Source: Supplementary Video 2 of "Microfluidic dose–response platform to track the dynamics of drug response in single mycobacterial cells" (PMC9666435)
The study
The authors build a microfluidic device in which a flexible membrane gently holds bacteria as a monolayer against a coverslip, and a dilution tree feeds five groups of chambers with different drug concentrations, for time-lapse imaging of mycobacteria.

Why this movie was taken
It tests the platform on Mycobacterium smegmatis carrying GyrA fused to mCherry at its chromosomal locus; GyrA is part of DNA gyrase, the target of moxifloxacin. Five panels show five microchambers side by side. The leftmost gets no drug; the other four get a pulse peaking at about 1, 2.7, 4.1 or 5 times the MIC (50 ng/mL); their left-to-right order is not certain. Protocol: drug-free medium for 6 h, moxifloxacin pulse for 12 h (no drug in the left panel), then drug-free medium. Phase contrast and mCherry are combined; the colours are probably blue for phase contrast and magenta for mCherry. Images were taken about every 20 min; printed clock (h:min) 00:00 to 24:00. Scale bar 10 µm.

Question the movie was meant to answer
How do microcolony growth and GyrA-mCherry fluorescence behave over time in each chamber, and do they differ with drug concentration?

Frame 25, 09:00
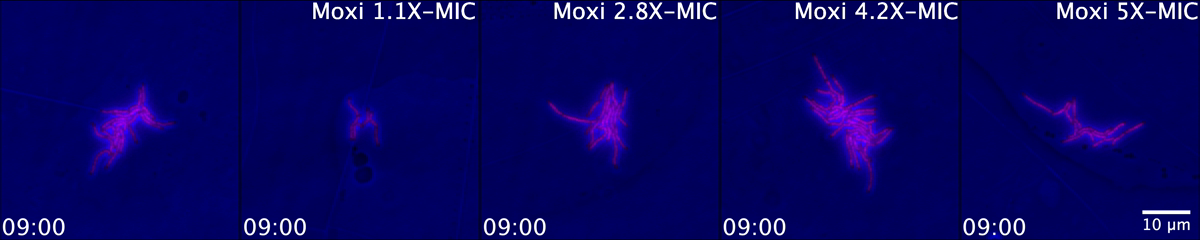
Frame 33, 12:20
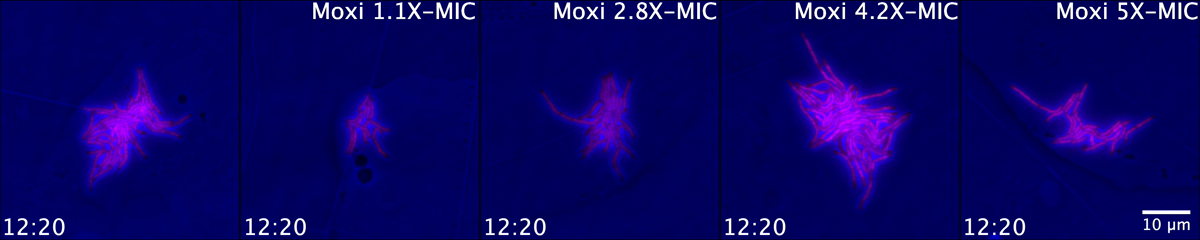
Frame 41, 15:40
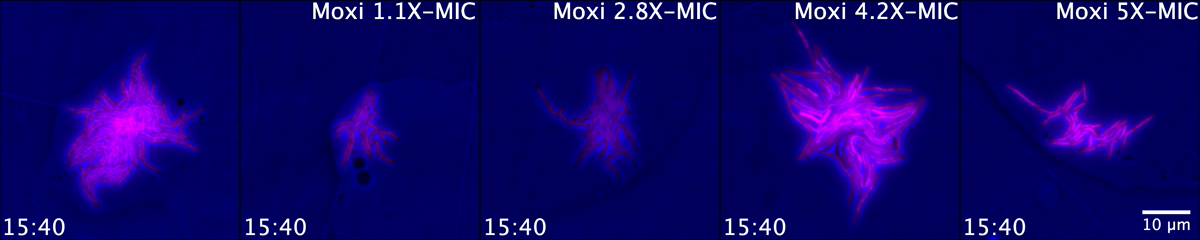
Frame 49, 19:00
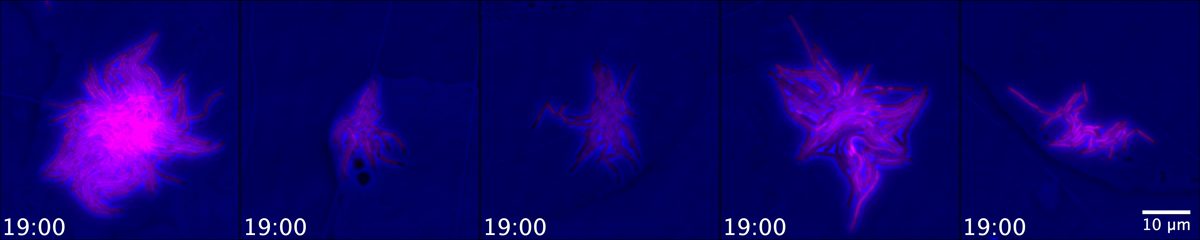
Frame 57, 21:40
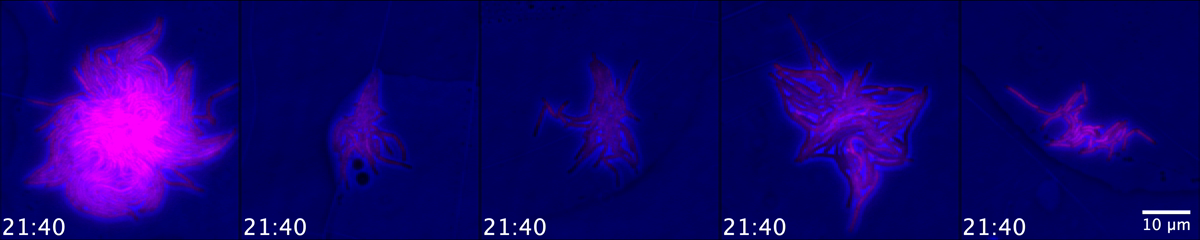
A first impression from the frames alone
One cell becomes extremely bright, looks swollen at one end, then disappears among intact neighbours. Seen: the cell outshines its neighbours from about 15:00, saturates by about 16:00 and leaves a pale gap between 17:40 and 18:20. Inference: lysis after unusual gyrase accumulation, failed division or turgor bulging; overlap of cells or a cell tilting then moving out of plane could look similar. It is a rare outlier in a colony where nearly all rods persist, so a distinct death route is possible.

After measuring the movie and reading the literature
A gyrase-bright cell swells, then suddenly empties
In a colony exposed to an antibiotic that targets the enzyme gyrase, one bacterium became far brighter than its neighbours for the gyrase tag over about five hours, widened at one end, and then lost nearly all its signal between two images, leaving an empty gap, as if it had burst; most other bright cells did not do this.

What could not be shown comes first. No membrane dye or raw stack is available, so lysis is inferred. Whether gyrase-bright cells burst more often than dim ones at the same dose could not be tested. The fate of bright tracks, which I could count, does not support a general rule: 1 of 7 in the M. smegmatis drug panels ends in abrupt loss, and in M. tuberculosis 2 of 3 at 5x MIC but 0 of 22 at 2.4x and 3.6x, four of those still bright when the movie ends.

The single event itself is real. In the 4.2x colony a V-shaped rod climbs in GyrA-mCherry from about 12:40, clips the display by about 15:40 and stays saturated to 17:40 while the cells just above it stay flat. Its left end widens from 2.7 to 5.0 pixels at a fixed threshold while the equally saturated middle hardly changes. By 18:20 its footprint is at neighbour level. The unmixed phase signal shows a pale wedge in its place that lasts to the end; neighbours move in, and a speck stays at the swollen end. Defocus or overlap would not give this combination. I judge lysis about 90% likely.

It is not the colony's only loss. One step earlier a rod of ordinary brightness also disappears beside a new hole, so brightness is not required. Another brightened cell simply faded, so it is not sufficient.

The M. tuberculosis movie contains one clear repeat. At 5x, the brightest mCherry rod of its microcolony, widened at one end, loses cytosolic GFP (171 to 23) and most mCherry in one step, leaving a pale beaded ghost. A second rod raises mCherry nearly three-fold while GFP declines, then loses GFP arm by arm, the last in the final frame. Its brightening is therefore not thickness or focus.

The parts are known: gyrA promoter induction by fluoroquinolones in E. coli, GyrA induction and rare lysis in the source, explosive lysis in Pseudomonas, and polar swelling in drug-treated M. smegmatis, the nearest precedent opened. Cause is untested. The medium switch at 18:00 falls inside the loss interval and may have contributed, although swelling began earlier.

The paper shows the rod in Fig. 4a at 18 h and its absence at 21 h without comment; the figures opened otherwise report colony means or M. tuberculosis fate classes. What remains is a small, well-documented sequence in three cells at most, worth tracking in the raw stacks and not yet a rule.

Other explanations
1) Tilt or movement out of plane: about 5%. Explains sudden loss. Against: neighbours stay sharp, the phase gap persists about 6 h, neighbours move in, no defocused glow. Ejection of an intact cell under the membrane is not strictly excluded.
2) Two overlapping cells: about 3% as a full explanation. Overlap does not give a smooth 5 h rise along the whole V and then loss of both layers with a gap. Two daughters joined at the kink remains possible.
3) Display or acquisition artefact: about 2%. Panel-wide dimming at the same time (median 104, 93, 86 in frames 45-47) is real but far smaller than the cell's loss. Clipping exaggerates contrast with neighbours but cannot create the loss.
4) Medium or pressure switch at 18:00 as a trigger: about 15% as a contributor. The switch falls inside the 17:40-18:20 interval. Against it as sole cause: swelling began about 16:20, and the other loss preceded it (17:00-17:40).
5) Prophage or toxin induction: not testable here.
6) The extra mCherry is free or cleaved fluorophore rather than gyrase: open. Near-complete release in M. smegmatis suggests a soluble pool, while beaded mCherry stays behind in M. tuberculosis (inference).

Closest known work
NEAREST: PMC8433163 (passages opened): M. smegmatis in a microfluidic device shows knob-like polar swelling and elongation under compound CB7620870. Same: organism, setting, swelling at an end. Differs: drug; no gyrase reporter; no brightening followed by sudden loss in the passages read.
PMC9666435 (source, opened): GyrA-mCherry induction by moxifloxacin at lower doses and rare lysis in M. tuberculosis; not linked cell by cell.
PMC10896071 (passages opened): levofloxacin causes explosive lysis among other fates in stationary-phase P. aeruginosa. Differs: species, no preceding target rise.
PMC6170449 (passages opened): fluoroquinolones raise gyrA promoter output in an E. coli reporter construct; possible mechanism for brightening, no fate data.
PMC6761567 (passages opened): M. smegmatis replication reporters under gyrase inhibitors; suggests gyrA/gyrB copy number may rise; no such lysing cell in the passages read.
PMC7911356, PMC6443821, PMC8072944: search abstracts only.
Left as new: the sequence gyrase-bright, end-swollen, then abruptly lost, documented in 1 M. smegmatis cell and 1 clear plus 1 partial M. tuberculosis cell. Same-lab work on DNA-damage response and fate is recalled from memory and was not retrieved, so prior publication is not excluded.

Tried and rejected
Raw blue channel as phase: misleading because magenta adds to blue; B minus R used instead. Loss detector on the main movie recovers the visible event and one new one; its hits in the 5x panel at frames 1-2 (defocus), 6-7 and 41-42 (bending) were not credible. Same detector on M. tuberculosis: 164 hits, mostly movement. Persistence-filtered GFP-loss list: 83 hits including clock digits, motion and a focus change; its largest (178 px) is the bright 5x rod, but no rate can be drawn from it. Bright-track fate test: against a general brightness-lysis rule; one of its 26 M. tuberculosis tracks was the scale bar and was removed. A threshold track is not always one cell.

